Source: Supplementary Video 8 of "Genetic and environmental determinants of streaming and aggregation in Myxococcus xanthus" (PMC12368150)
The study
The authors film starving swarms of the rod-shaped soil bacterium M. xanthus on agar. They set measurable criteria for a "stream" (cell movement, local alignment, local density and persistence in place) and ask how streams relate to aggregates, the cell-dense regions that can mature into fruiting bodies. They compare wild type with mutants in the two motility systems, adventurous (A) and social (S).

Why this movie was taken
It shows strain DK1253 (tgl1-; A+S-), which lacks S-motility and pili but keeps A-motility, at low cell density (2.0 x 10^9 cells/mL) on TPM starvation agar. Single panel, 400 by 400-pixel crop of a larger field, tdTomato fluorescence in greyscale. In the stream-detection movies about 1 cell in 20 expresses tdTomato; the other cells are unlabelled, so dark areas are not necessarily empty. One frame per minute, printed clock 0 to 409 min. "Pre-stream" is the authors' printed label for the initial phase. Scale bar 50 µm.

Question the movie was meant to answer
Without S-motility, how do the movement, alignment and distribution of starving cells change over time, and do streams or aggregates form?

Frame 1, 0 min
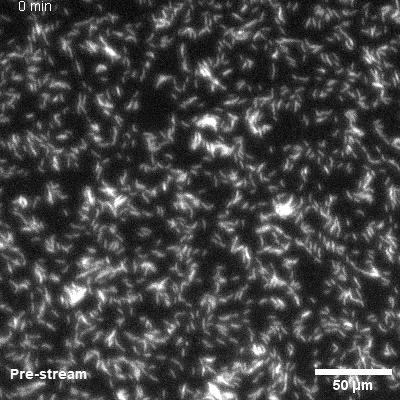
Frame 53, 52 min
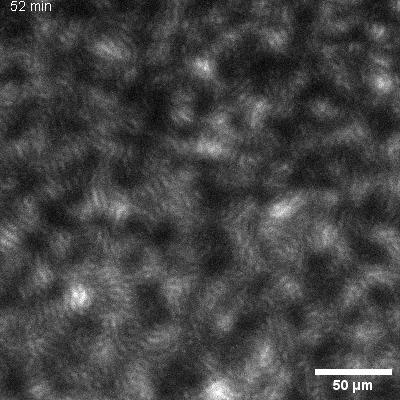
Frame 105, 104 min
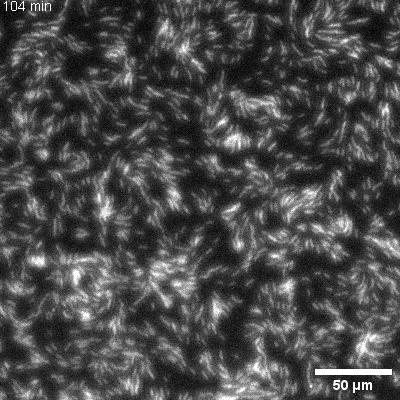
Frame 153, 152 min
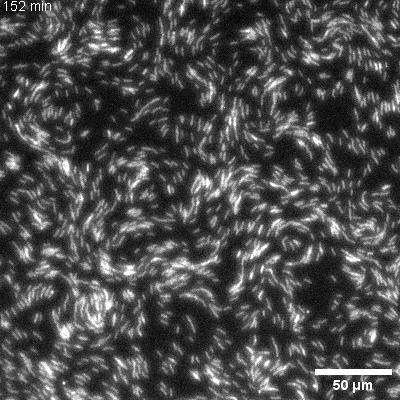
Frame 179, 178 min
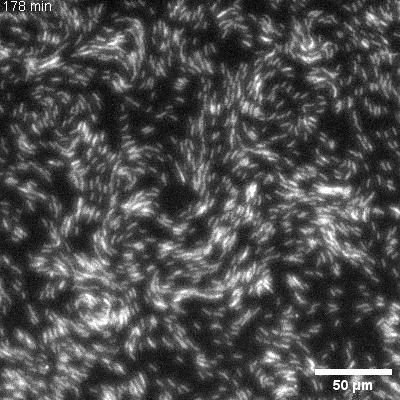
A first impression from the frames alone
Two starting clumps may become the sites of rotating whorls instead of aggregates. Seen: the brightest lower clump at 0 min stays in nearly the same place through 58 min, is a dense patch at 70-105 min, and that place becomes the concentric counterclockwise swirl by 128-187 min. The clump right of centre likewise persists and elongates, and the short-lived second whorl turns close to that site at about 140-152 min. Inference: inherited crowding may seed curved motion (a local vortex) by forcing flexible gliders to turn, so early density is converted into rotation instead of recruitment. The long-lived ring has no obvious starting clump and other clumps simply disperse, so the link is suggestive only.

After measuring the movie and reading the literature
Whorls not generally seeded by starting clumps
In one film of starving Myxococcus without pili, the brightest starting clump in the lower left ends up beside a long-lived whorl, but across 26 whorls only two of the five densest starting spots had one close by, about what chance gives.

The first reader proposed that two bright starting clumps of pilus-less Myxococcus xanthus become sites of rotating whorls. The lower-left coincidence is real; the rule is not supported. Three things limit this verdict: the cells of the clump could not be followed, there is no second A+S- movie, and one subset test came out in the reader's favour.

The lower-left clump holds its place from 0 to 88 min and is in focus again from about 61 min. By 94-106 min it is a strip on the rim of a ring with a dimmer middle. A closed counterclockwise vortex is found there from 100 min to the end of analysis at 250 min, starting 17 µm from the clump. Later a bright mass sits inside the whorl; whether it is the same cells is unknown.

The right-hand case is weaker. That clump elongates and is lost after about 80 min. The short whorl starts 20 µm away, while the clump's own site comes to flow in the opposite sense.

Whorls are common in this field. Requiring rotation all around a point, optical flow found 43 lasting at least 20 min; shuffled frames gave none. Of the five densest starting peaks, two had one of the 26 early whorls within 25 px, against 1.64 expected; of ten, three against 3.41. Some durable whorls formed in sparse places.

Against this reading, the two densest peaks alone both lie near vortices lasting at least 40 min (p about 0.02), and long-lived vortices start in denser places (p=0.03, or 0.002 with density at 62 min). The two-peak result repeats at several durations but fails with a stricter detector and when the lower-left vortex is removed; the density excess lies in clockwise vortices, not the counterclockwise whorls proposed. The test would catch three true seeds in five about 80% of the time, but two only 33%. Seeding by this one clump therefore stays open.

The best reading is that rotation is a general product of collective gliding in this field. Its cause is untested. Published work on A+S- cells attributes spinning aggregates to suppressed reversals and trail following, and simulations to streams closing on themselves. The source paper displays A+S- whorls in Fig S8 and looping trails in S5 and S11, but measures only stream area, speed, alignment and density, and does not discuss whorls in the text searched. No persistent vortex was found in three other movies, although the detector recovered every whorl inserted into them; with one crop per strain that is only a lead.

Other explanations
1. Clump crowding seeds a whorl (first reader). For: lower-left site, the two-peak result, early rotation there and a bright mass in the later whorl. Against: the ring's first centre is 17 µm off in a dimmer hollow; the right site flows the other way; no effect without the lower-left vortex. As a general rule about 10%; for this one ring 35-40%; cause untested. 
2. Persistent density weakly biases where long or clockwise vortices form. For: rank results above; density still correlates with time zero at 100 min (r=0.44). Against: many uncorrected tests in one field, neighbouring vortices not independent, no relation with density at 150 min (p=0.37), sensitive to threshold. About 20%. 
3. Focus artefact: blur favours bright spots. Against: the clump is in focus at 61-82 min and the vortex is found before the 125 min refocus. Affects timing only; under 5%. 
4. Detector artefact. Against: shuffled frames give 0 and the lower-left whorl is visible by eye. Under 3%.

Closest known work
Nearest: PMC8651087 (opened, passages). A+S- (pilA) cells overexpressing TraAB form spinning circular aggregates by suppressing reversals and following trails; non-reversing mutants also swirl. Same: rotation in pilus-less gliders. Differs: nutrient agar, larger structures, and the plain A+S- parent does not form them; in its model closing trails, not starting clumps, nucleate them. 
PMC4415783 (opened, passages): simulated streams close on themselves, or several cells swirl about a fixed point, to make rotating aggregates from random starts. Same: local origin of rotation. Differs: simulation, no measured clump. 
PMC11754464 (opened, passages): local polar order and defects drive layering in M. xanthus. Differs: no starting clumps in the passages read. 
Left as new: only one clump-whorl neighbour pair and a post hoc density hint in one field; not an established result.

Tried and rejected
A tangential-orientation filter responded to blurred blobs and missed the visible whorl; block cross-correlation was dominated by 0-1 px shifts. Optical flow with a six-sector closed-rotation test was kept. A counterclockwise bias was rejected: strong counterclockwise and clockwise areas are equal (0.160/0.156 at 140 min). Single-cell tracking of clump cells was not possible (defocus, overlap). Side lead, not the finding: 43 vortices here against 0, 0 and 0 in the other three movies, with inserted whorls recovered 9 of 9. It is one crop per strain, and the A-S+ movie is much later (809-1218 min), so no strain claim is made.

